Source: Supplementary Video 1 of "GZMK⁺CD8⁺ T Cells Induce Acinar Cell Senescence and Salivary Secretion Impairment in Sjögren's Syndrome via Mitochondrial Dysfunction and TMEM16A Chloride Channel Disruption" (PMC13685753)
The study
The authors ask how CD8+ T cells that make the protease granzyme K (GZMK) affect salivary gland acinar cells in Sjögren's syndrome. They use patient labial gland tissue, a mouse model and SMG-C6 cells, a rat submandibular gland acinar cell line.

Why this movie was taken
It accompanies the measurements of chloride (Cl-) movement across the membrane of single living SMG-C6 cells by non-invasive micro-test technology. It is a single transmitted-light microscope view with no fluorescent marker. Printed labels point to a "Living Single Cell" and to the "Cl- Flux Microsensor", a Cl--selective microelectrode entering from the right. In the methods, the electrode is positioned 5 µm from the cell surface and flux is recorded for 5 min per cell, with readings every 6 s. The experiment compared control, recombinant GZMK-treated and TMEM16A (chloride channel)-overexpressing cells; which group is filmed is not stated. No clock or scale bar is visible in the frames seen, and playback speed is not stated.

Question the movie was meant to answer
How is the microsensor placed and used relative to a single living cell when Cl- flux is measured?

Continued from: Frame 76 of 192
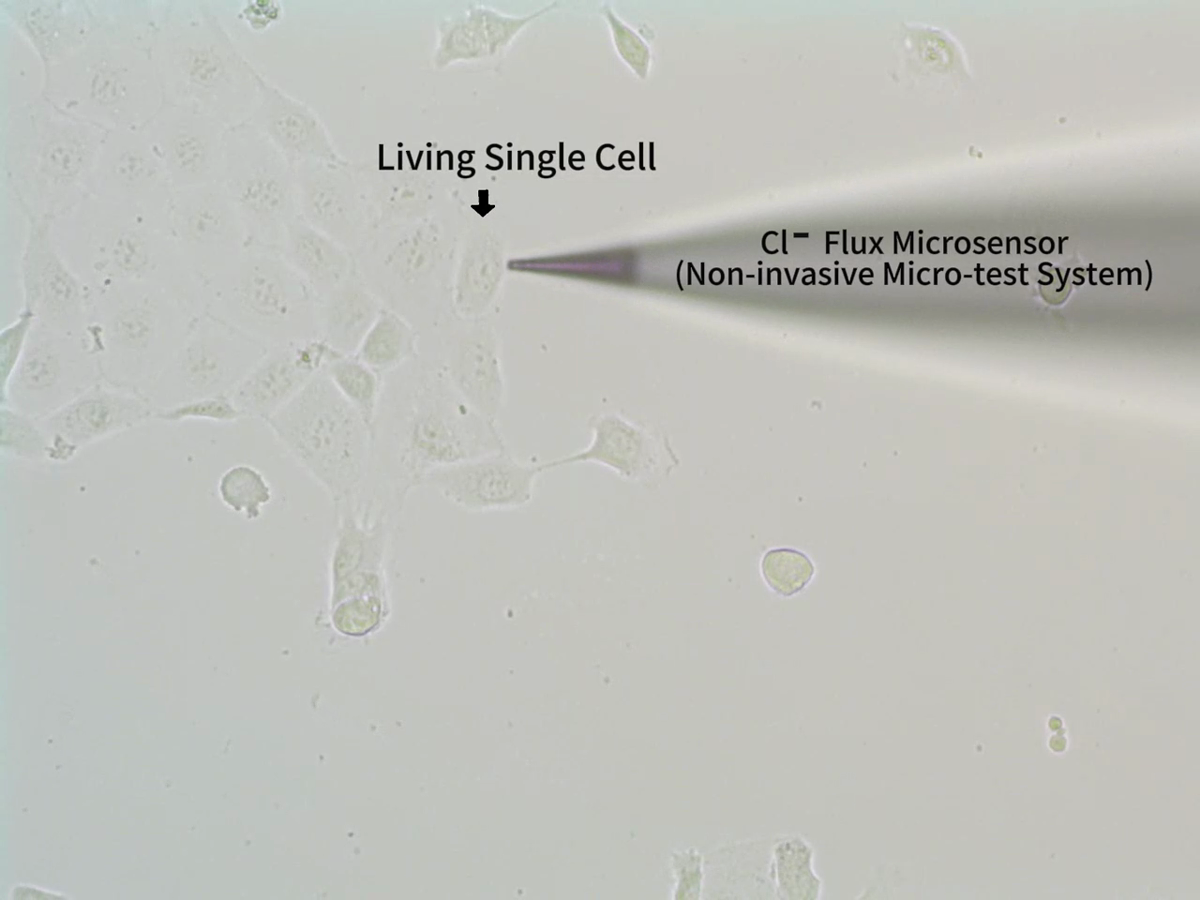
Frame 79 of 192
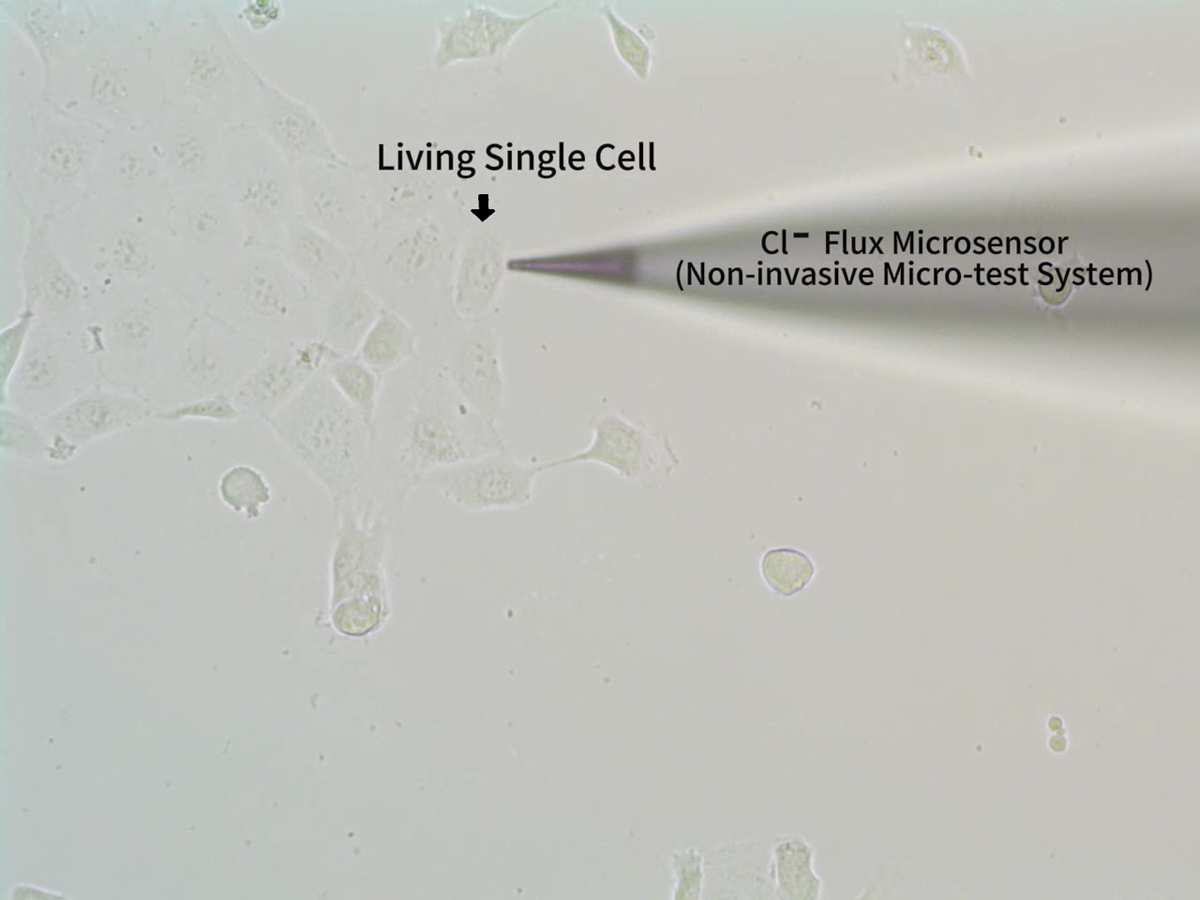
The labelled cell did not visibly change over this short interval, and the sensor tip stays beside the same stretch of its free edge. These frames still replay the opening near hold, so they cannot show that the cell stayed steady for longer than the original recording did.

The stillness in that recording helps the measurement, because the Cl- difference outside a cell falls off steeply with distance. If the edge crept toward or away from the tip, the reading would change even with constant transport through TMEM16A, NKCC1 or other pathways. Here the cell's edge and its contact with the sheet stay fixed, so any change in the reading would be unlikely to come from cell movement in the plane of view. Three frames are too few to judge slow swelling, shrinkage or migration, and Cl- transport could be steady or changing without showing in brightfield.

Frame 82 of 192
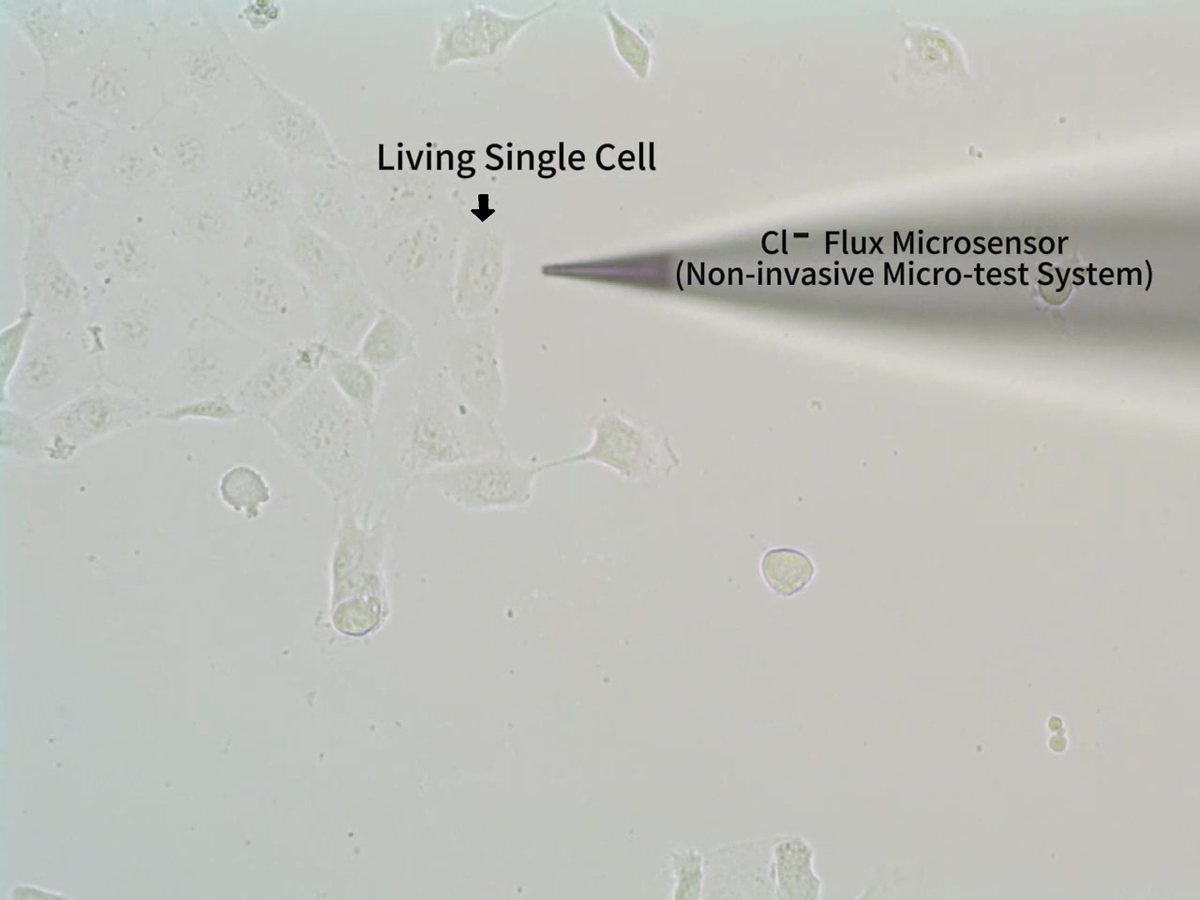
The labelled cell's surroundings are shown being sampled farther from its membrane, but this is the same withdrawal as at frames 33 and 34, replayed. The tip begins to leave at frame 81 and by frame 82 is about three quarters of a cell width out, along the same path with the same partway position, and the loose particles again sit where they did then. The 48 frames between the two views are the length of the clip, not a measurement rhythm. A single near-to-far step is still all that was recorded.

In the experiment, repeated steps would turn one flux estimate into a time course of net Cl- transport. A sustained change in TMEM16A or NKCC1 activity could then appear across the 6 s readings, whereas Ca2+-driven bursts shorter than that would be blurred or missed. The movie cannot show how many steps make one reading. The cell shows no tethering, recoil or shrinkage as the tip leaves, so this one withdrawal caused no visible mechanical disturbance.

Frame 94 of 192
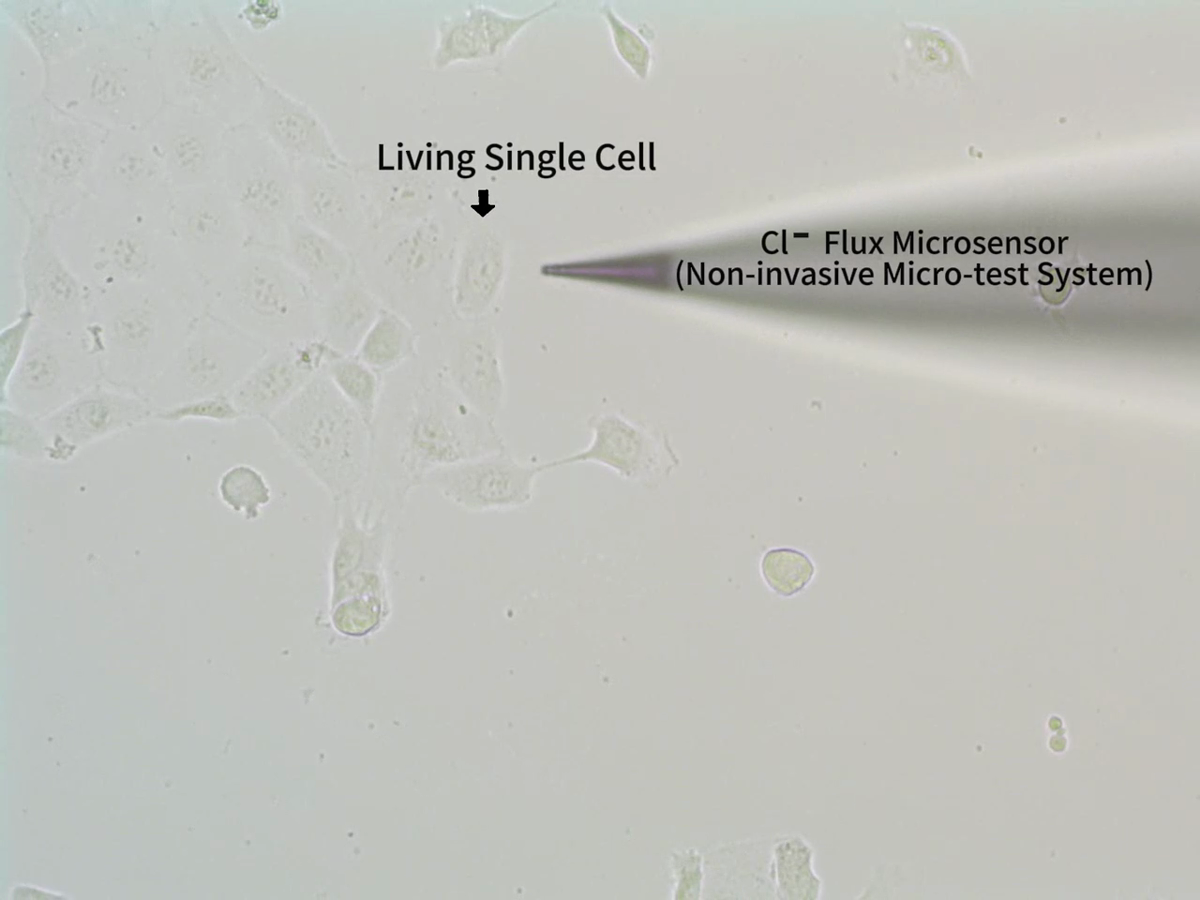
The labelled cell and its neighbours do not visibly change while the sensor tip holds at the far position. This is the earlier far pause again, with the loose particles following the same drift, so it supports no fixed routine and adds no recorded time.

How much cell time the recording covers is unknown. It contains a single withdrawal and no return, so if one near-far cycle gave each 6 s reading and the clip is continuous, it would span less than about 6 s. Salivary acinar cells stimulated in other work typically take tens of seconds to shrink as they lose K+ and Cl-, and cultured cells crawl over minutes. The absence of shrinkage is therefore weak evidence about Cl- loss. The still, thin margin of the cell joined by the fine process likewise says little about its motility. TMEM16A can open within a fraction of a second, so Cl- transport could change during this pause without altering cell shape.

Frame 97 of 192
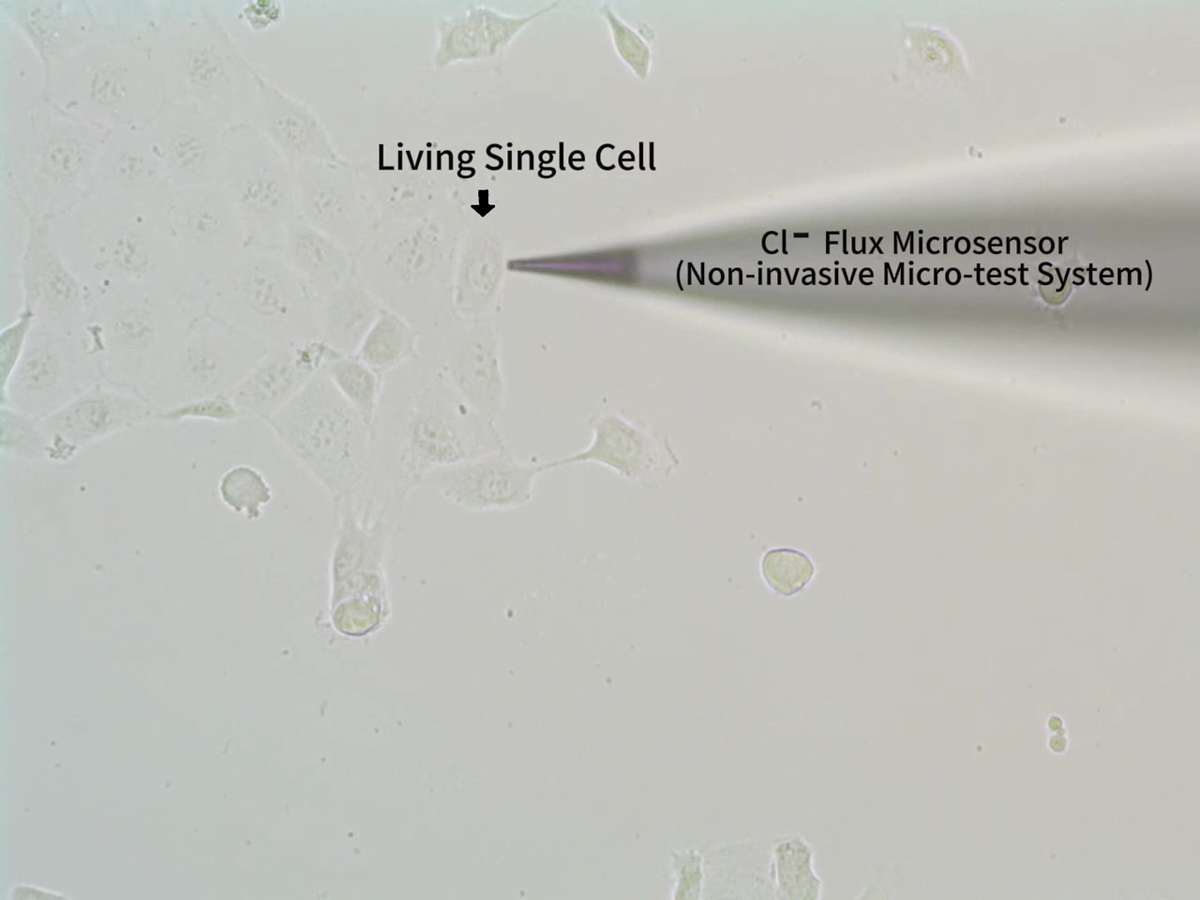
The labelled cell appears with the sensor tip beside its membrane again, because the clip starts over a second time. The tip is still at the far point in frame 96 and at its starting place in frame 97, and in the same step the loose particles jump back to their first positions. No approach to the cell was filmed here either, so neither a near-far-near excursion nor the cell's reaction to an arriving tip can be judged.

In a real series, returning to one membrane patch would matter because transporters may be unevenly spread over the cell. Successive readings could then be compared as changes in net Cl- transport over time rather than differences between patches. The recorded step is about three quarters of a cell width, and around a small source like this the Cl- gradient is probably steepest at the membrane. A straight-line Fick calculation over that distance would then tend to underestimate flux at the surface, though it could still rank cells measured with the same geometry.

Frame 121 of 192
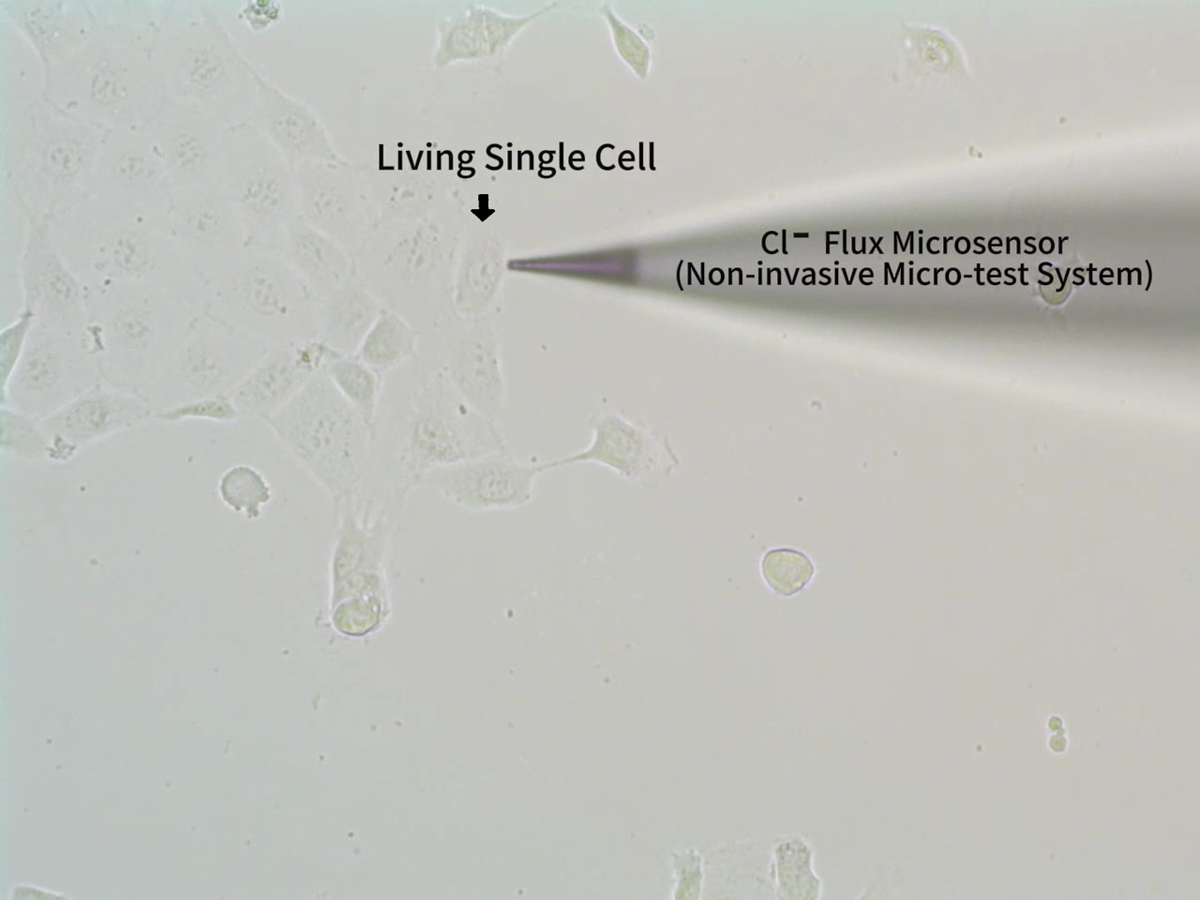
The labelled cell and its neighbours did not visibly change, with the sensor tip beside the same stretch of membrane. This is the opening near hold shown for a third time, as the repeated particle paths show, so the stillness is not independent evidence.

No stimulus is seen being added, so the cell may be near rest. In salivary acinar cells studied elsewhere, NKCC1 keeps Cl- inside well above its electrochemical equilibrium (PMC12939591), but TMEM16A stays mostly closed while cytosolic Ca2+ is low. Net Cl- flux at rest can therefore be small even though the driving force for Cl- exit is present, and a steady outline fits that state. If this cell had been treated with GZMK, a change in channel abundance would probably have developed over hours beforehand, making this recording a snapshot of its result. Neither treatment nor channel activity can be read from the cell's shape.

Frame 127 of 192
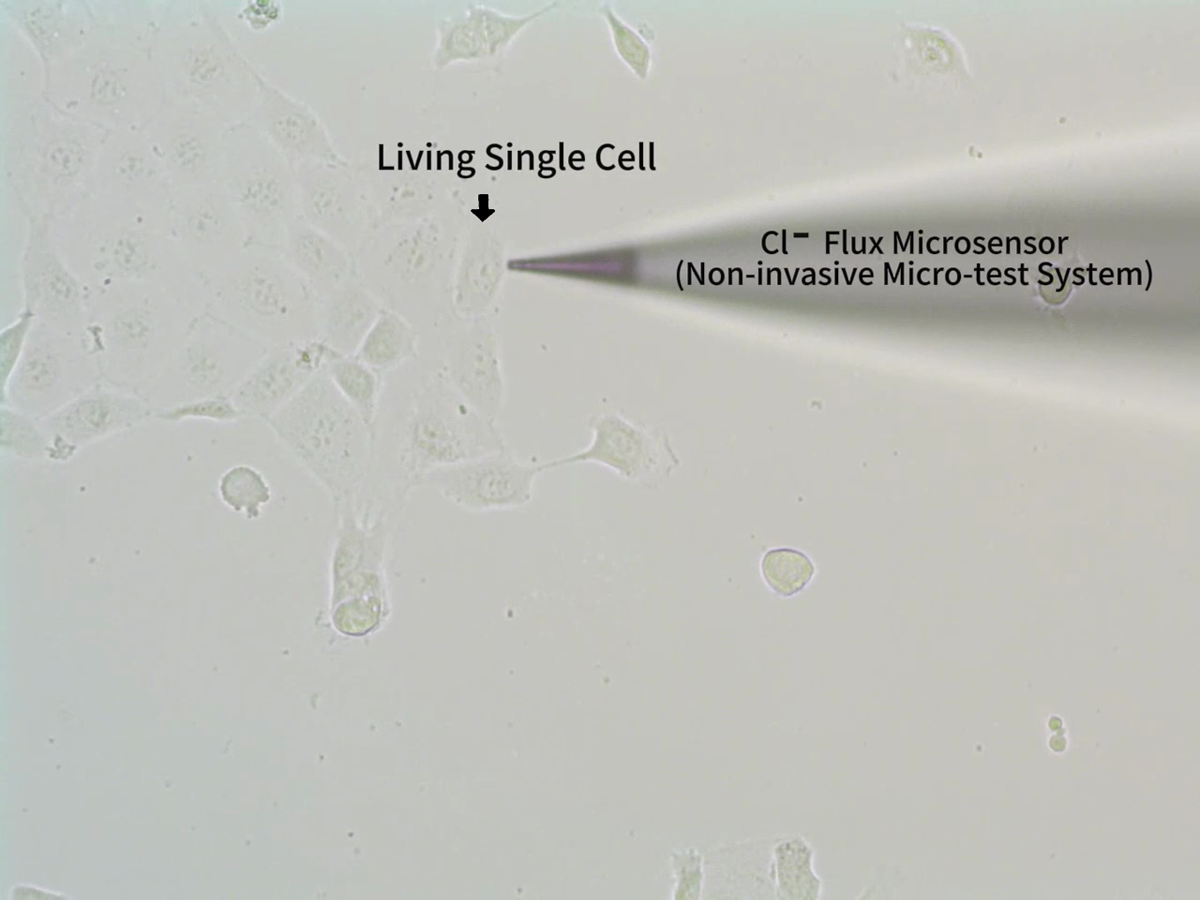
The labelled cell and its neighbours did not visibly change over these six frames, and the sensor tip stays beside the same stretch of free membrane. The frames repeat the last part of the recorded near hold, so they say nothing about how regularly the sensor moves.

The cell's steady outline suggests that its salt and water contents were not changing grossly, but this does not mean Cl- transport had stopped. In epithelial cells generally, Cl-/HCO3- exchangers can swap one anion for the other with little immediate volume change, and the sensor would register that Cl- movement as well as flow through TMEM16A. Assigning the flux to TMEM16A therefore depends on comparing treated and channel-overexpressing cells, ideally with a channel blocker, and not on this view.

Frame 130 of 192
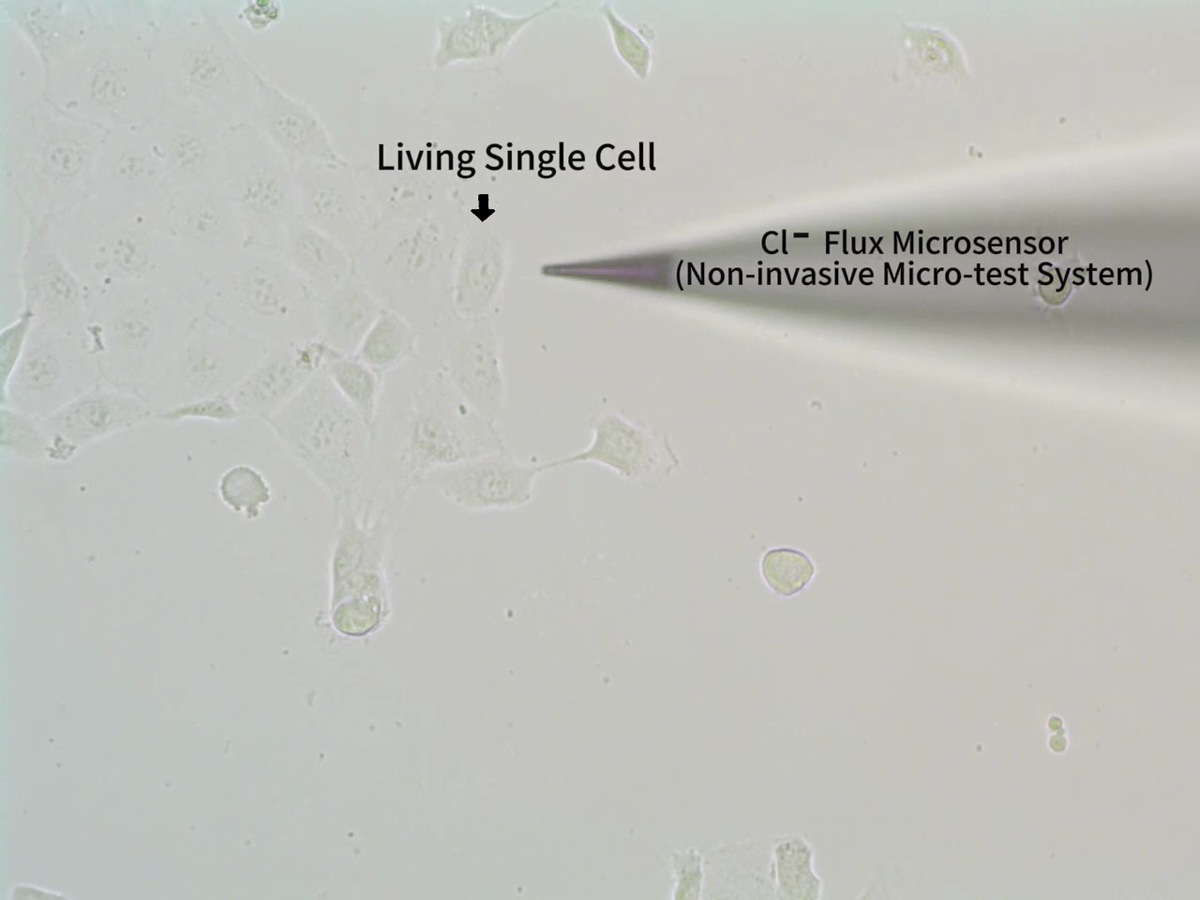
The labelled cell is shown as the sensor leaves its free edge, in the same recorded withdrawal seen at frames 33 and 34. The tip is again partway out at frame 129 and three quarters of a cell width out at frame 130, with the loose particles in the same places. The exact repeat comes from the looped clip, so it shows neither a fixed routine nor a lack of response by the cell.

The stated interval between readings does limit which cell behaviour can be resolved. In isolated salivary acinar cells Ca2+ oscillates about 5 to 8 times a minute under weak stimulation, and in living mouse glands about once a second (PMC8352588). Such signals would be expected to open TMEM16A in pulses. With one reading every 6 s, oscillations faster than about one per 12 s could not be followed faithfully and might appear as a false slow rhythm. Sustained differences between treatment groups would still average out clearly over 5 min.

No tethering or recoil of the cell is visible.

